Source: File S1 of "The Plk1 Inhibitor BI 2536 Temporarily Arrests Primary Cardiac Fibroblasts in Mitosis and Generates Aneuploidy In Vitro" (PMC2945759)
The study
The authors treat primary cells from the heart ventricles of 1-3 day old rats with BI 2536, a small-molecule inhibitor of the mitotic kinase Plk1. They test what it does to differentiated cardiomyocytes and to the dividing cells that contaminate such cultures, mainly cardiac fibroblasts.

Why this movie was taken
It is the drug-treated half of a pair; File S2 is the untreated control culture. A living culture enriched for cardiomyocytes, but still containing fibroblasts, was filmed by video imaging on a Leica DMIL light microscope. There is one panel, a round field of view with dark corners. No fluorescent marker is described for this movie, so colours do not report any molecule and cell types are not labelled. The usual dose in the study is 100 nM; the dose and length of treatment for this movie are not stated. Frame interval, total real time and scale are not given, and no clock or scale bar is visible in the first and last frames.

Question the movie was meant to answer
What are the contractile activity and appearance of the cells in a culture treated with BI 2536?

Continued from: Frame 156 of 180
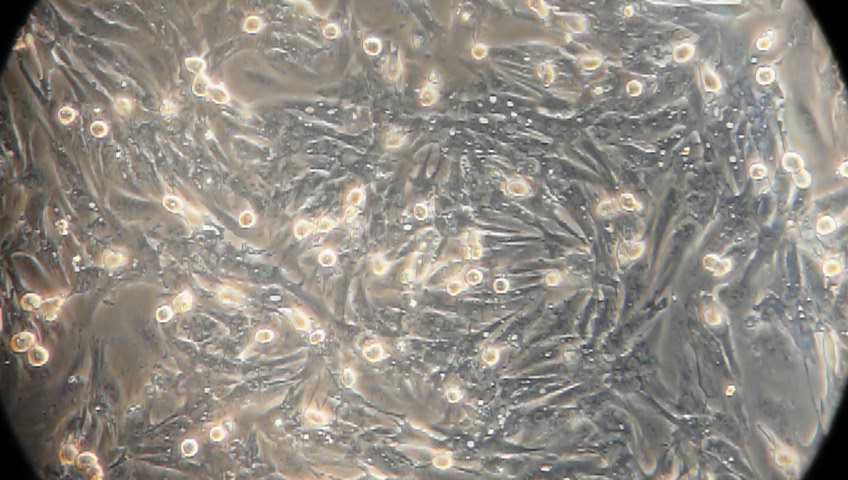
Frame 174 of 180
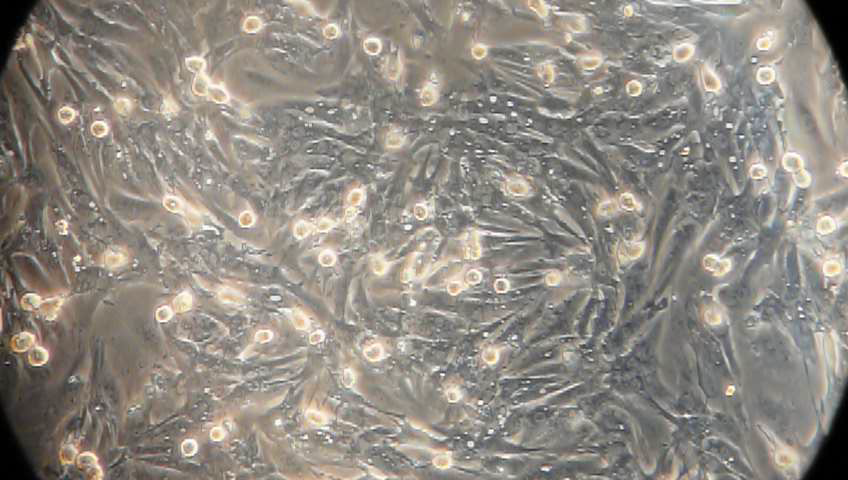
The myocytes finish relaxing and come to rest. The slow tail of the recoil is over by about frame 165, and the sheet is then still to frame 174. The looped pair, the perched cluster below it and the rounded cells at the left edge are back at their resting positions.

Because many bundles in this sheet have shortened abruptly and recoiled in step, they must contain working cardiomyocytes, although shape alone does not say which elongated cell is a myocyte and which is an aligned fibroblast being pulled. Full recovery after each beat argues against calcium overload, which would leave the cells shortened. The rounded cells neither divide nor detach, so mitotic arrest and death remain unresolved without markers.

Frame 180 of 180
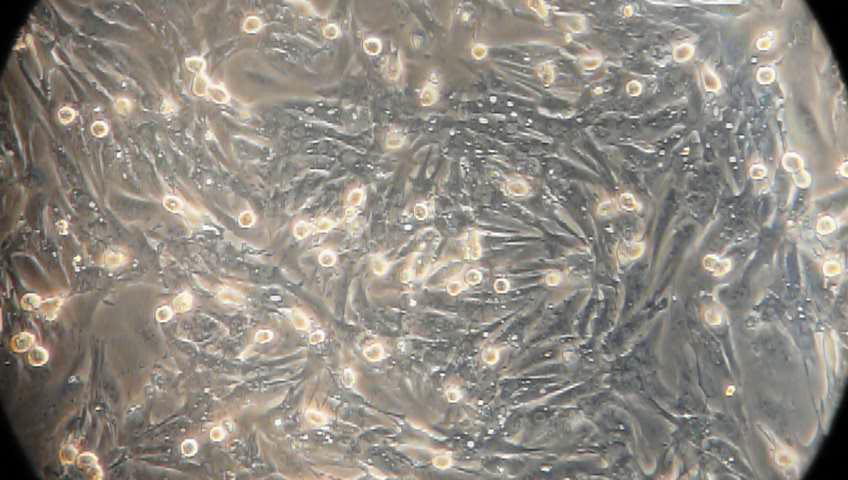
The culture ends at rest between beats, attached and spread. From frame 174 to frame 180 the bundles, the looped pair in the upper central sheet and the rounded cells at the left edge all hold their positions, as expected of relaxed myocytes with long sarcomeres. This pause follows a complete contraction and recoil and isn't a loss of activity.

The beating sheet shows that the myocytes keep excitation, calcium cycling and coupling at this unstated time and dose. A Plk1 inhibitor should mainly hit cells entering mitosis, so non-cycling myocytes and resting fibroblasts could both remain. The many rounded cells fit arrested or dying dividers, and nearly all sit where they did at the start; none divides or flattens. This frame sequence alone cannot show whether their number is drug-related.

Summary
In neonatal ventricular cultures, an action potential admits calcium, sarcomeres shorten, and relaxation follows as calcium is pumped back. Gap junctions spread excitation, while attachments and fibroblasts limit visible movement. Dividing cells need Plk1 to build a spindle; I know of no established role for it in the cardiac beat, though it helps regulate arterial smooth muscle contraction (PMC12610839).

The treated culture beats throughout. It opens already contracted, relaxes between about frames 9 and 25, then contracts abruptly at about frames 29, 73 and 131, relaxing fully each time and ending at rest. The same sites move in the same directions in each beat, and separate groups start within about one to two frames of one another, with no visible wave. Excursions are small, mostly under about a tenth of a rounded cell's diameter, which makes them easy to miss. Broad, thin, probable fibroblasts hardly move. About 60 rounded cells sit on the sheet and ride the beats; none visibly divides or flattens. Real time is unknown.

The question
The movie answers this for contractile activity: the BI 2536-treated culture contracts repeatedly and in a coordinated way. The untreated culture in File S2 does the same, with contractions at about frames 35, 85 and 153 and a similar extent of movement (just over a quarter of the field clearly displaced in both). Successive beats are about 45 and 58 frames apart here and about 50 and 69 in the control, so both rhythms are uneven.

Appearance differs more. The treated sheet is spread and attached but carries about 60 phase-bright rounded cells, while the control field has few or none of that kind. That fits dividing cells arrested or killed by BI 2536, which arrests other non-malignant cells in mitosis with monopolar spindles (PMC5356661), but these cells are unlabelled and could be dying for other reasons. One field per condition, with dose and treatment time unstated, cannot establish the effect size.

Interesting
1. Each treated contraction stays above half its peak for about 21 frames, against about 12 in the control, although the beat intervals are similar. Rise and relaxation are both slower. This could be slower calcium re-uptake, a longer action potential, a cooler dish, or a difference between cultures; it also assumes equal frame rates. The measured difference is clear, its cause is not. Replicate dishes at fixed temperature with calcium and voltage imaging would test it.

2. Several rounded cells sit in touching or close pairs, as along the left side. They stay attached, but the members of a pair are pulled unequally with each beat, so they rest on different cells or attachments. They could be daughters of recent divisions, or arrested or dying cells that adhered. DNA dye, phospho-histone H3 and cleaved caspase-3, with hours of time-lapse, would separate these.

3. Some cells at the left and right margins are very broad and thin and hardly move with the beat. They may be ordinary spread fibroblasts, or polyploid cells that slipped out of a failed mitosis. The second is a guess, as nuclei are not resolved. DNA content, nuclear number and vimentin staining against the control would test it.

